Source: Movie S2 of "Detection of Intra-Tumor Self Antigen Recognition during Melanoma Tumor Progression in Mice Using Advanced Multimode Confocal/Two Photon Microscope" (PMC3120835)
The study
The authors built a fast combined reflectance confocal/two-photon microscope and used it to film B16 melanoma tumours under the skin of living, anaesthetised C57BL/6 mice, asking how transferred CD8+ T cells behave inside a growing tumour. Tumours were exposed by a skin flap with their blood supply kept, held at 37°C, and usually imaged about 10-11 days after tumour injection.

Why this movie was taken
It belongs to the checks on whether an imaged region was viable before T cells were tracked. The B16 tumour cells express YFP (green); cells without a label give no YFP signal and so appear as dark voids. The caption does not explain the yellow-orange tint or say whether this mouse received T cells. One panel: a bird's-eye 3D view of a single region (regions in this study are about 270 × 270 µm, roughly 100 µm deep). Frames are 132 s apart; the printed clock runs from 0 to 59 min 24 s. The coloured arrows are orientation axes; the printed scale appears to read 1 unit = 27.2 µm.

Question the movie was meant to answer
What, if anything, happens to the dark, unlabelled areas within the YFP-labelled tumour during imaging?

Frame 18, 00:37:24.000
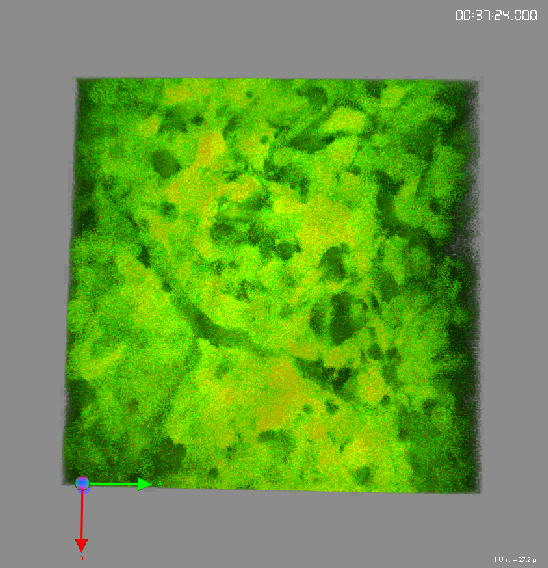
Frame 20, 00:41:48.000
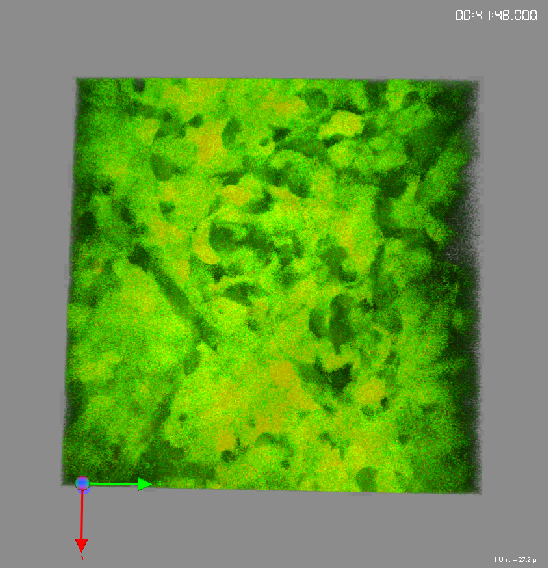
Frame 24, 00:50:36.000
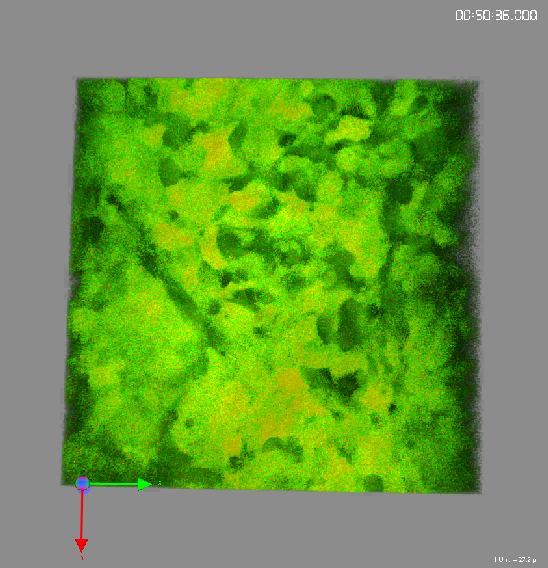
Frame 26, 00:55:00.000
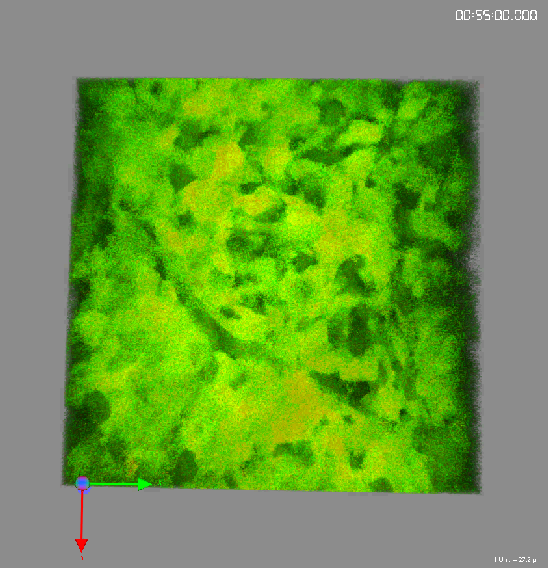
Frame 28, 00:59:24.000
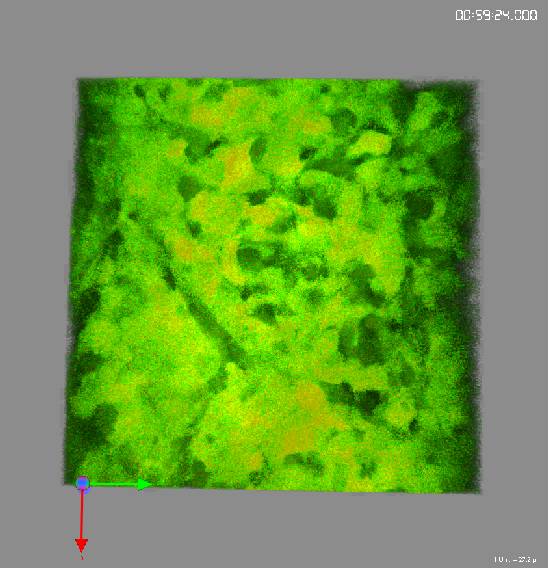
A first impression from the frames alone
An unlabelled space extends and withdraws short arms while the surrounding tumour holds still. Seen: from about 42 to 51 min the melanoma cells and large voids barely change, yet this space broadens at 44 min, tapers to a point at 46 min, puts out an arm about 12 µm long on the opposite side at 48 min, and has largely lost it by 50.6 min. Known: tissue macrophages and other leukocytes probe with processes on a minutes scale. Inference: this is the cleanest local, non-shared change in the dark compartment, so it bears most directly on whether the voids hold live host cells. Tumour cells bending at the border would look similar.

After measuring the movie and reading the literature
One unlabelled space in a tumour changes shape
In a living mouse melanoma, one of 26 dark, unlabelled spaces bulged to one side and then the other within about nine minutes while its surroundings changed little, probably because one or two unlabelled host cells moved there.

What cannot be settled comes first. There are no raw z-stacks, no cell marker and no dead-animal control, and none of the four other movies opened resolves void outlines. The claim concerns one dark space of 26 in one mouse.

A YFP melanoma shows its unlabelled contents only as holes. The first reader said that a hole at the upper-left end of a dark channel put out and withdrew arms between 42 and 51 min while the tumour held still. The change is there. After drift removal the space bulges left at 44 min, keeps a left tip at 46 min, shows a right-hand arm at 48 min and has lost it by 50.6 min. Of 1,100 non-overlapping boxes, one matches each arm, and it is the site of another dark body that comes and goes.

Depth is the main danger, because this surface-like view jumps between layers elsewhere. Frames 20-24 do not jump: surroundings correlate at 0.96-0.98, while the space falls to 0.86 between frames 22 and 23. Mixing all other frames reproduces frame 23 worse here than at any of 140 other patches (16.9 against a maximum of 10.1). Depth may add to the broadening from frame 19 and the narrowing by frame 25; it poorly explains the side switch.

Several measurements cut the other way. The core is dark in all 28 frames. The right-arm site also dims in frames 6 and 12-14, and the left outline reaches equally far in frames 6-7 at a loose threshold. The right arm is caught once. New extension is about 5-8 um, less by the printed scale; the quoted 12 um is nearer centre-to-tip length.

A live unlabelled cell moving is the best account. Whether it is one cell with processes, or a small leukocyte passing a fixed gap, is untested, as is bending of tumour-cell borders. Abundant myeloid cells and leukocytes near vessels make a host cell plausible.

The paper already says that unlabelled ghosts move and uses this as its viability test; in the passages read it neither measures them nor describes arms, and Figs 4, 5, S4 and the equation image do not plot them. Labelled macrophages "hugging" and "nibbling" B16 cells are known, as is contact through protrusions. What is left as new is one in-place shape change: an example of familiar behaviour that fits the authors' statement without identifying the cell.

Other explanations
1) A separate small unlabelled leukocyte passing beside a fixed dark gap (about 30%, inside the 75%). For: a second small dark body comes and goes about 80 px away, and T cells in these tumours reach several um/min. Against: no bright gap between arm and body in frame 23 at this resolution.

2) Depth shift or surface rendering (about 12%). For: depth jumps are large elsewhere, part of the broadening from frame 19 and narrowing by 25-26 coincides with one, and there is dimming at the arm sites in earlier frames. Against: 22->23 surroundings match at 0.98, and frame 23 here is worse reproduced from other frames than any of 140 other patches. A thin depth never otherwise visited is not excluded without raw stacks.

3) YFP tumour-cell edges bending or a gap opening (about 10%). Cannot be told apart by identity. Against: the bright lobe below the body stays put.

4) Noise, compression or lateral drift (about 3%). Against: 1 of 1,100 control boxes matches, and that one is another visible dark body.

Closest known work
Nearest opened: PMC3120835 (source; passages read), the same movie, reports moving unlabelled ghosts. Left as new: only that 1 of 26 dark spaces changes outline in place.
PMC13193709 (passages read): LysM-reporter macrophages in subcutaneous B16-F10, filmed through a skin flap, "hugging" and "nibbling" tumour cells; same tumour type and similar activity, but labelled and identified.
PMC5360706 (review, passages read): cites tumour macrophages with low motility and prolonged contact through cytoplasmic protrusions.
PMC8341626 (passages read): negative-contrast imaging of unlabelled cell motility in marrow and lymph node; warns that cells with thin bodies or protrusions are harder to see.
PMC2561985: tried, unavailable; no claim made from it.

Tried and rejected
Lateral drift: removed, shape change remains. Depth: large at frames 10-17, 19->20 and 24->25; tested by the plateau and the depth-mix test, and does not explain frames 21 and 23 well. Noise: rejected. An earlier control of 1,190 boxes included boxes overlapping the feature; replaced by 1,100 non-overlapping boxes, same conclusion. Minimum-finding to track the nearby dark body failed, locking onto other voids; no speed is claimed. One-frame event counts found other dark transients (4-12 per frame, against 1-3 bright), so the space is prominent, not unique. In the void census a second void, near (331,204) beside that moving body, also had an attached event of 50 px or more (61 px, frame 21). The first drift search hit its range limit in early frames and was redone. Source passages were read alongside the first pixel checks, earlier than planned.

